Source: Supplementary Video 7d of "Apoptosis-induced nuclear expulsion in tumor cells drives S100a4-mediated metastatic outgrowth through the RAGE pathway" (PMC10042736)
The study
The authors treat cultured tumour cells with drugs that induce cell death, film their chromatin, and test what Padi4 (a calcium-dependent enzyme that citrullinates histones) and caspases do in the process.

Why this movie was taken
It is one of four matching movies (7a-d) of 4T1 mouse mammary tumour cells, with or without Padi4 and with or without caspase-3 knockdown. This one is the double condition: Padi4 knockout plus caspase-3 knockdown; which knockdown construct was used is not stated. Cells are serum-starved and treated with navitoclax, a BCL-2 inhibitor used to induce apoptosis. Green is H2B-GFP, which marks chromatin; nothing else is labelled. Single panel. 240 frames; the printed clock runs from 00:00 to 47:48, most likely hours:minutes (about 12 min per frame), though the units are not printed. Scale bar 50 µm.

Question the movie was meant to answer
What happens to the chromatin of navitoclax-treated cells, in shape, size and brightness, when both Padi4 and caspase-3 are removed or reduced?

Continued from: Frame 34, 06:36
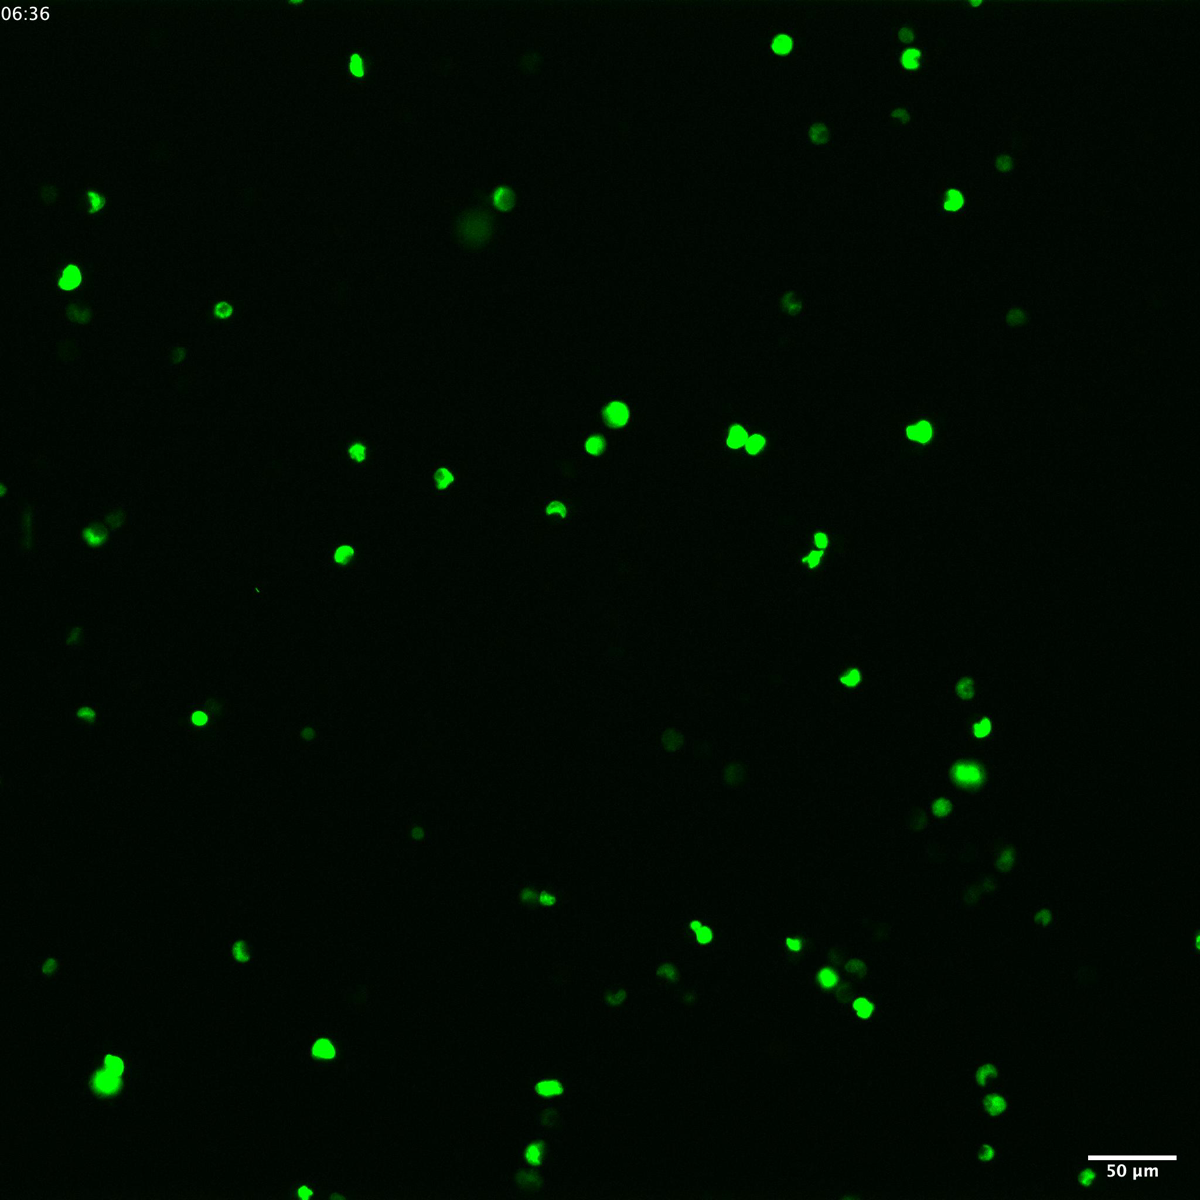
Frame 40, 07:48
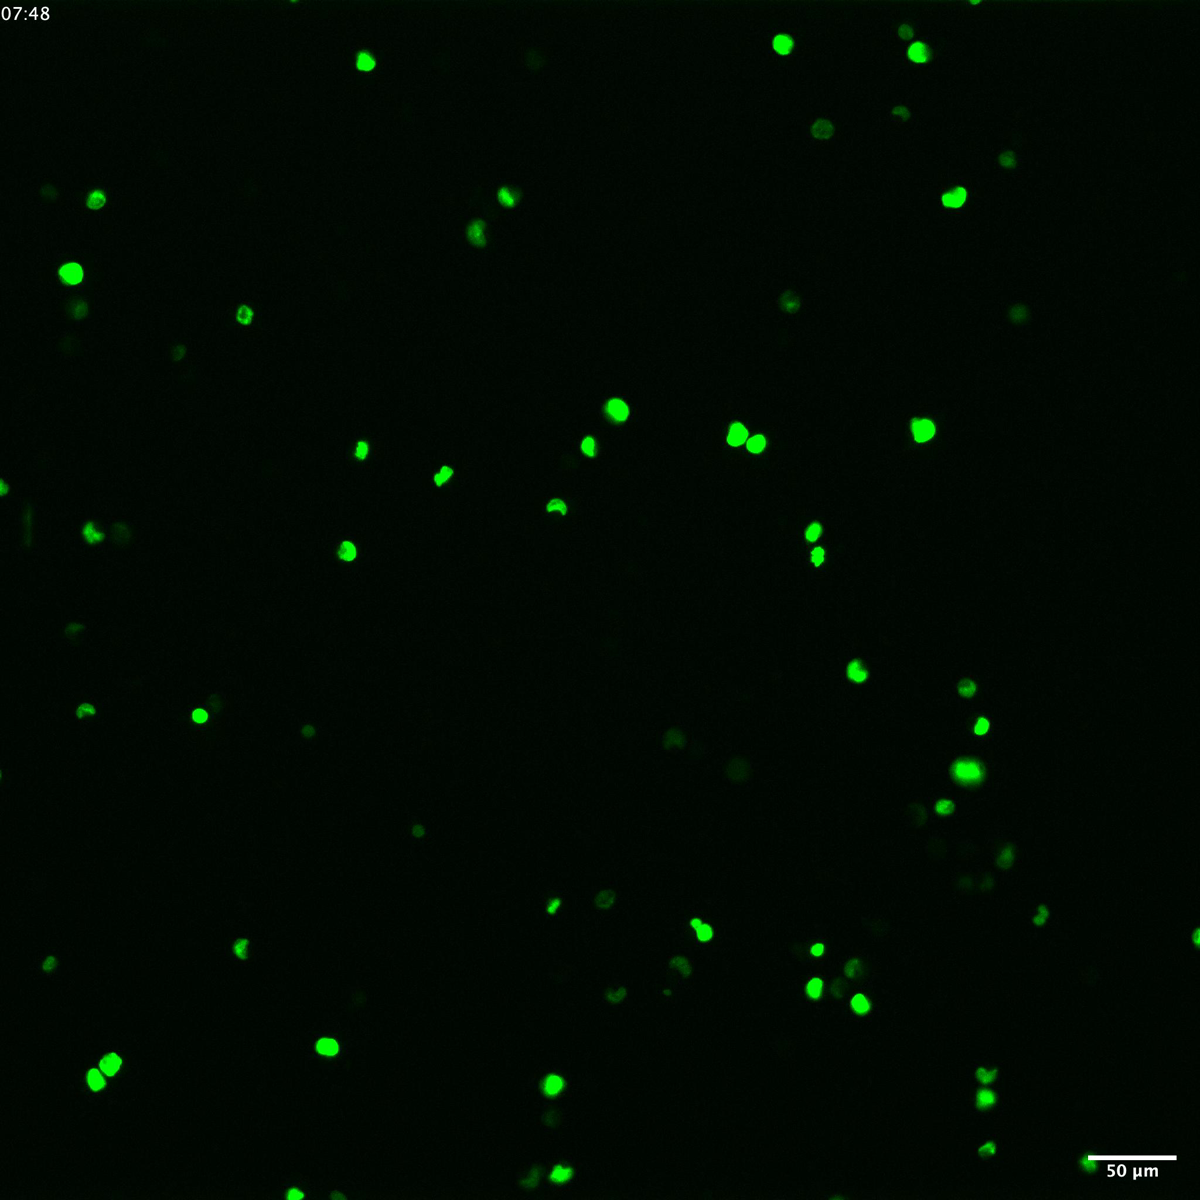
Most cells are still alive and moving with intact chromatin, and this interval settles the open swelling question. The bright nucleus that had seemed to widen is sharp and compact by 06:48, blurs over its neighbour from 07:00 to 07:24, then is sharp again by 07:36. Its cell is probably rolling or climbing over that partner and leaving the focal plane. The faint disc in the upper group also returns as a compact, notched nucleus, and a third nucleus in the lower cluster spreads into a dim cloud at 06:48 and is compact again by 07:48. Burst chromatin would not be expected to re-form three times.

A clearer endpoint appears beside the haloed nucleus. The neighbour above it, notched and turning until about 07:00, shrinks from about 11 to 9 µm into a smooth oval by 07:24 and then stops moving. Shrinkage, loss of the notch and arrest together fit pyknosis at or near death, without fragmentation. Residual caspase-3, caspase-7 or water loss could drive it.

One dim nucleus passes its neighbour and ends about 30 µm beyond it, so others remain motile. The haloed nucleus never sharpens.

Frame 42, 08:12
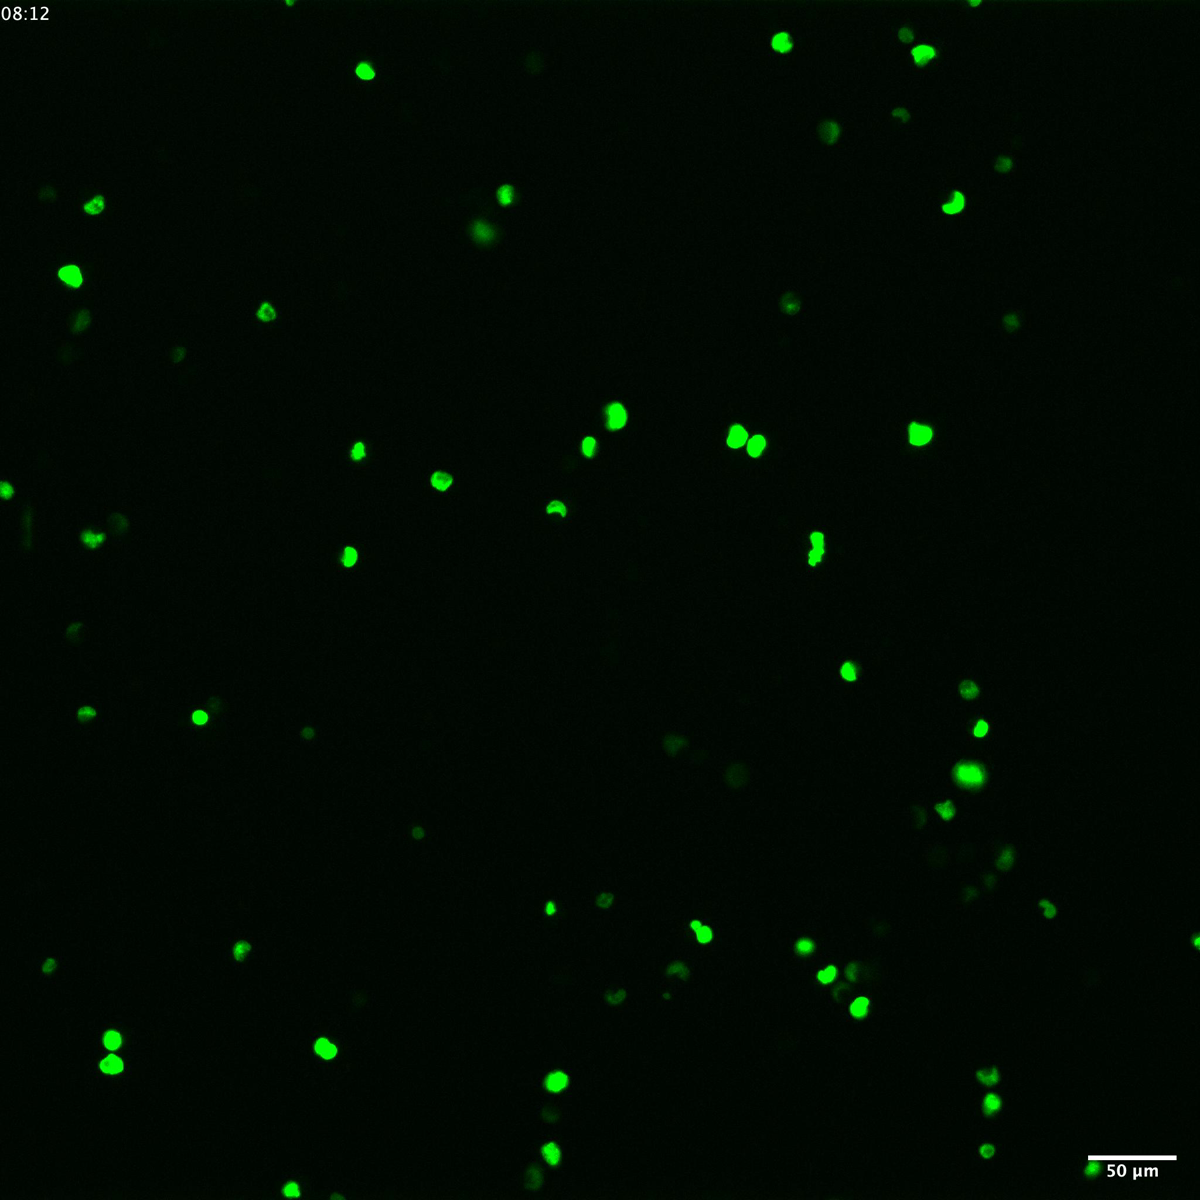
Most cells keep one intact chromatin body each, and the clearest activity is between neighbours. In a touching pair at the lower left, two bright nuclei swing from oblique to side by side to stacked within 24 minutes, without either breaking up. The two cells are probably adhering and rotating about each other, through motility or weak attachment to the dish. In another pair, the gap between nuclei closes until they appear joined, which fits cells pressing together or overlapping; fusion cannot be judged without a membrane label.

Nuclear folding remains reversible: one bean-shaped nucleus rounds up and then shows two lobes, while a separate two-lobed nucleus opens into a rounded, textured body. One nucleus softens into a diffuse disc about 16 µm wide; given the earlier reversals, a focus change is likelier than swelling.

The knobbed and haloed nuclei hold steady, and the oval nucleus that condensed by 07:24 stays small, smooth and still. Condensation and softening therefore occur in single cells, each followed by stillness, while fragmentation is absent. The motile pairs show that most of the population has not reached that stage.

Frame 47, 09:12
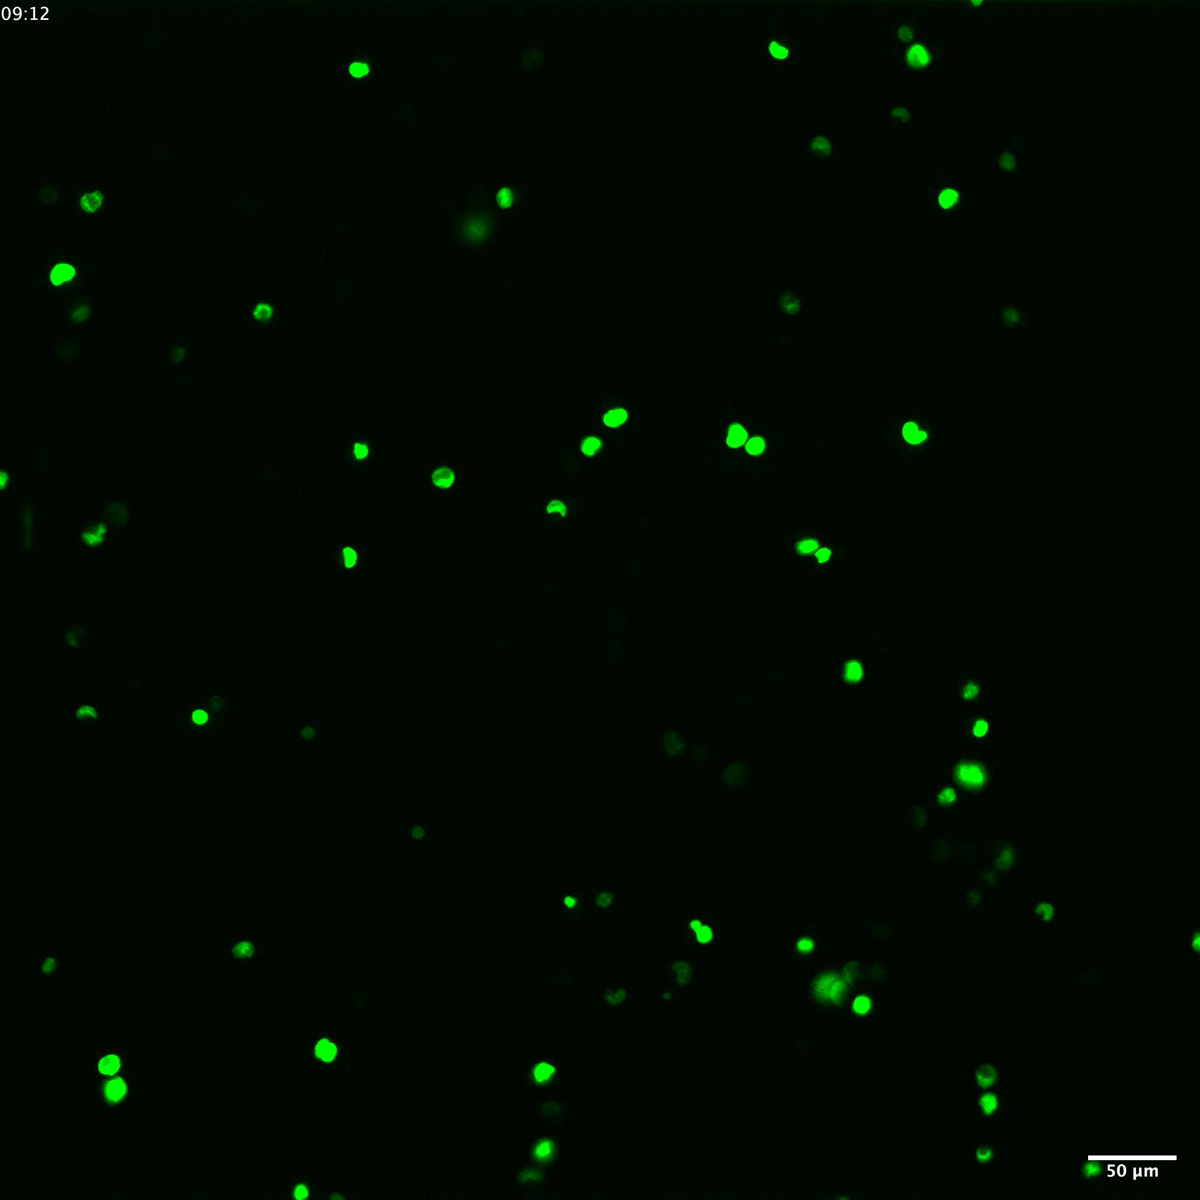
The cells remain mostly motile with intact chromatin, but one nucleus in the lower cluster is worth following as a candidate for chromatin expansion. It stays compact until 08:36, enlarges by 08:48, and by 09:12 is a dimmer, uneven cloud about 20 µm wide, roughly double its starting width. Nuclear swelling or rupture would do this, but so would the cell lifting out of focus, as a nucleus in this cluster probably did at 06:48. Only failure to re-form a sharp nucleus would favour release.

The softened nucleus I noted at 08:12 tightens somewhat, then spreads again to a fainter disc; this fluctuation fits changing depth better than steady decondensation. The lower-left pair keeps swinging around each other, and a joined-looking pair resolves into two touching bodies, favouring contact or overlap over fusion. A crescent nucleus rounds up, while a rounded one becomes deeply notched, so most nuclei remain pliable.

In the same lower cluster, the small nucleus that condensed early and then travelled has now settled as a smooth oval about 7.5–8 µm wide. Its arrest supports pyknosis, again without visible break-up.

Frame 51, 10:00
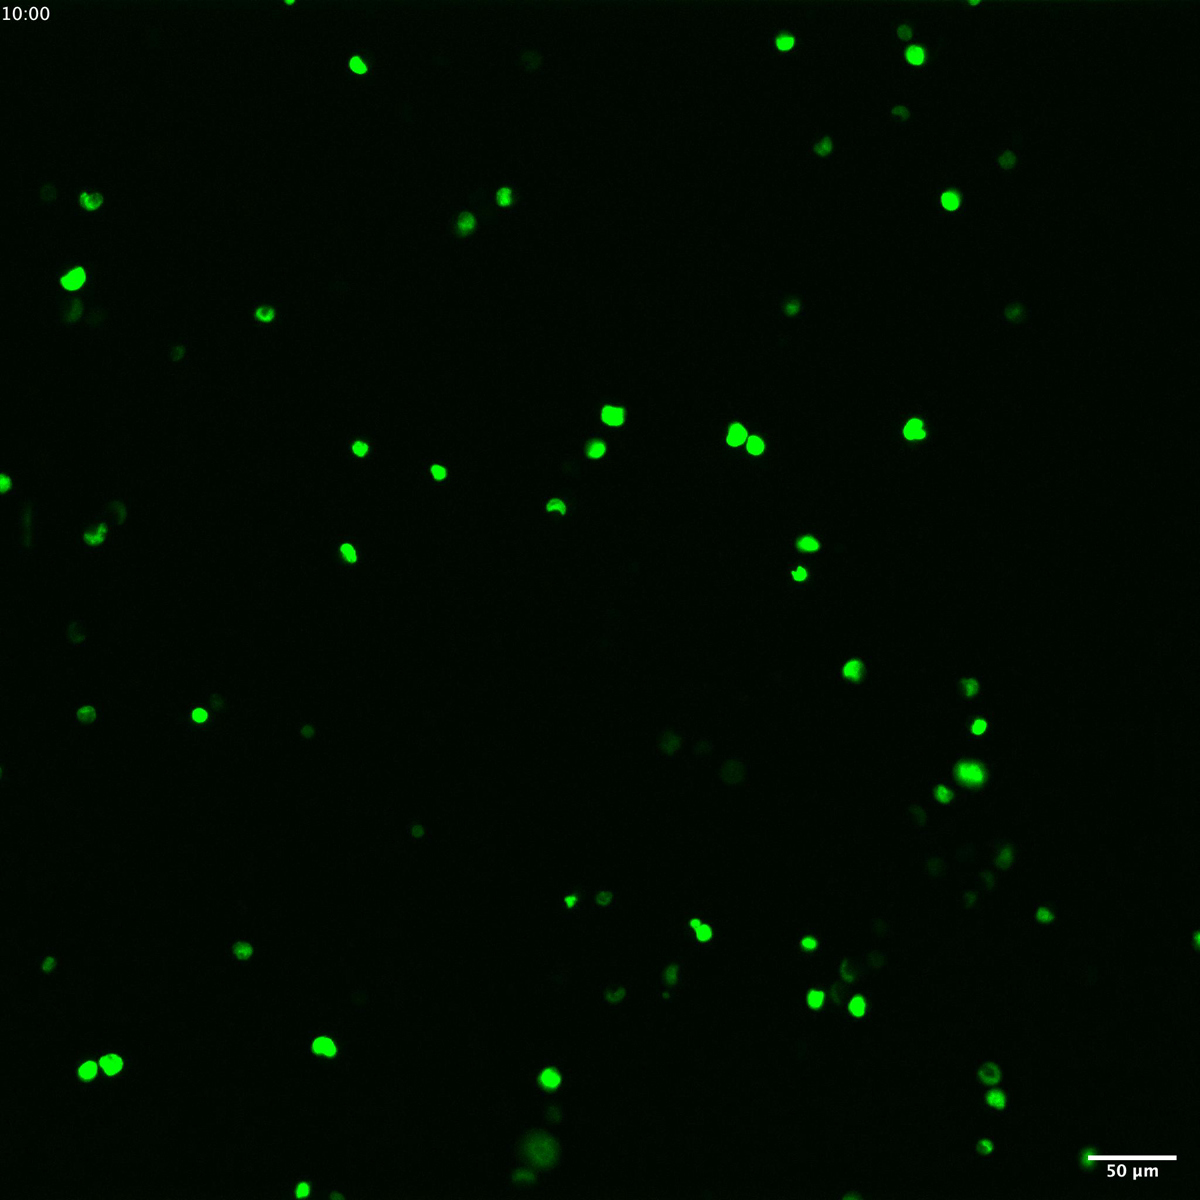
Several cells reach an endpoint in this interval, while others keep rolling. A solitary, ring-like nucleus in the upper half collapses between 09:48 and 10:00 from about 10–11 µm with a pale centre to a smooth, dense oval near 8.5 µm. Such abrupt compaction in one 12-minute step suggests pyknosis; turning edge-on is possible, and persistence would favour condensation. In a nearby touching pair, the smaller nucleus swings around its partner, and from about 09:36 both hold one outline.

Near the bottom, a bright nucleus first grows soft-edged from about 09:12, then at 10:00 opens in one step into a dim cloud about 24 µm wide. The small nucleus touching it stays in focus, so real expansion competes with this cell lifting.

My expansion candidate at 09:12 was a focus change: it is a compact nucleus again by 09:48. The lower-left pair shows how such images arise. Its two nuclei merge into one large round signal from 09:24 to 09:48, then separate by 10:00, so one cell probably climbed over the other. The haloed nucleus is unchanged.

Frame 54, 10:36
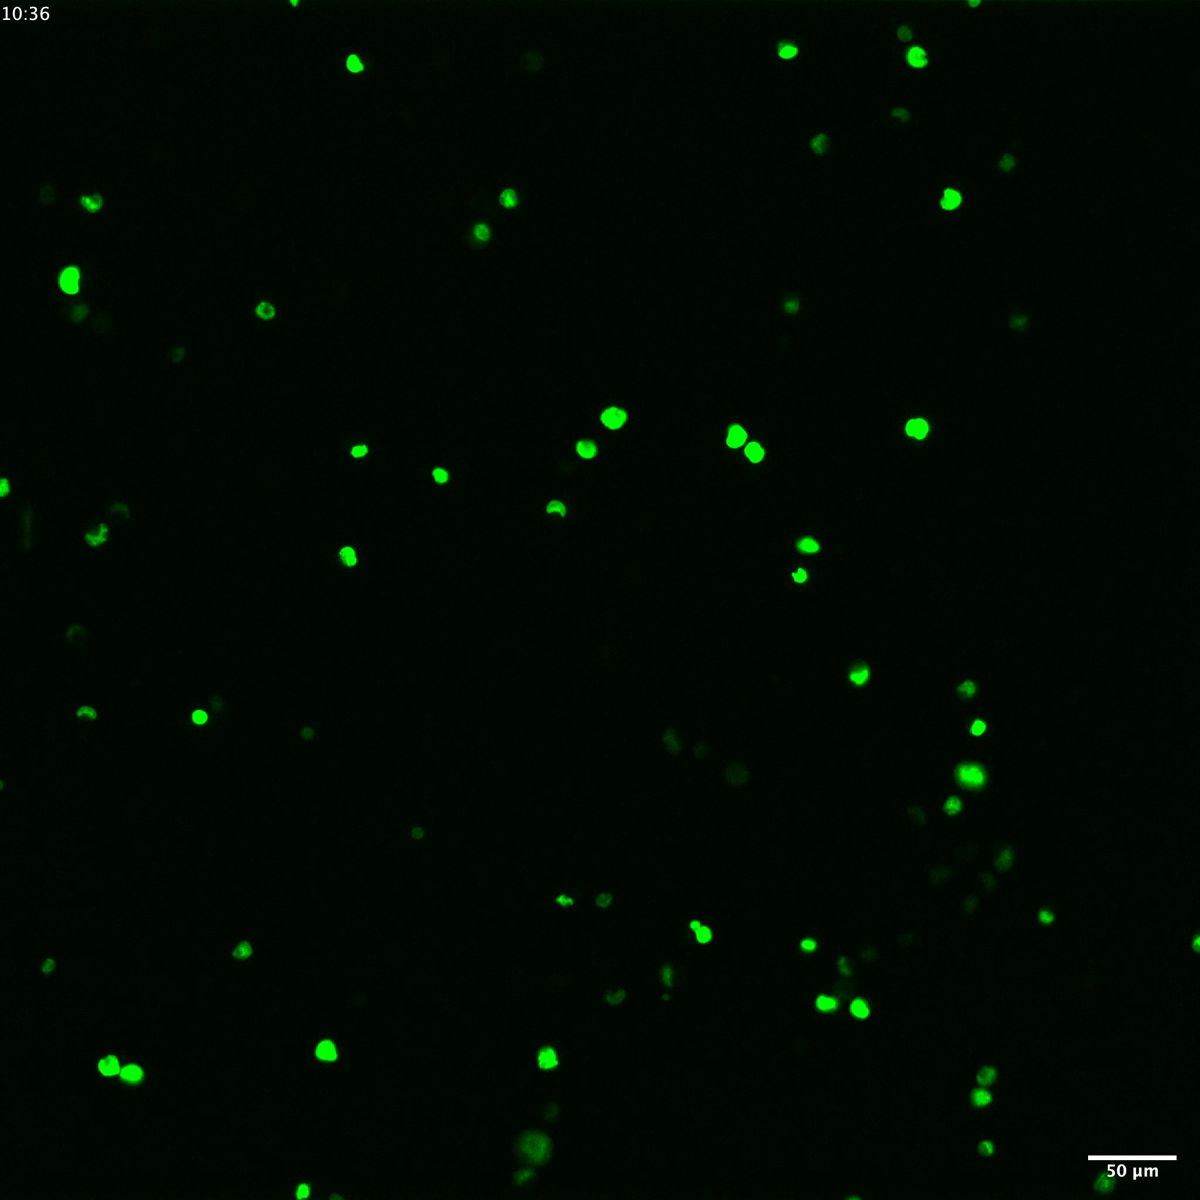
The cells that still move keep rolling around their neighbours, while those that changed by 10:00 hold their new state. In the lower-left pair, the smoother nucleus seems to swing beneath its notched partner within 12 minutes and ends on the opposite side, about 25 µm away. Adhesion between two poorly anchored, motile cells would do this.

Nuclear shape remains reversible in other cells: one nucleus goes from notched to two-lobed to rounded. A patchy nucleus on the left narrows to a crescent and stays so; in other apoptotic cells chromatin can gather into caps like this, but a cup-shaped nucleus turned sideways looks the same.

The solitary nucleus that collapsed at 10:00 stays smooth, dense and about 8.5 µm wide, with no further turning or shape change. That weakens the edge-on explanation and supports condensation, without fragmentation. The cloud near the bottom persists beside its sharp small neighbour, tightens from about 24 to 20 µm and begins to show internal texture. That is more like swollen chromatin than simple defocus, though depth change is not excluded.

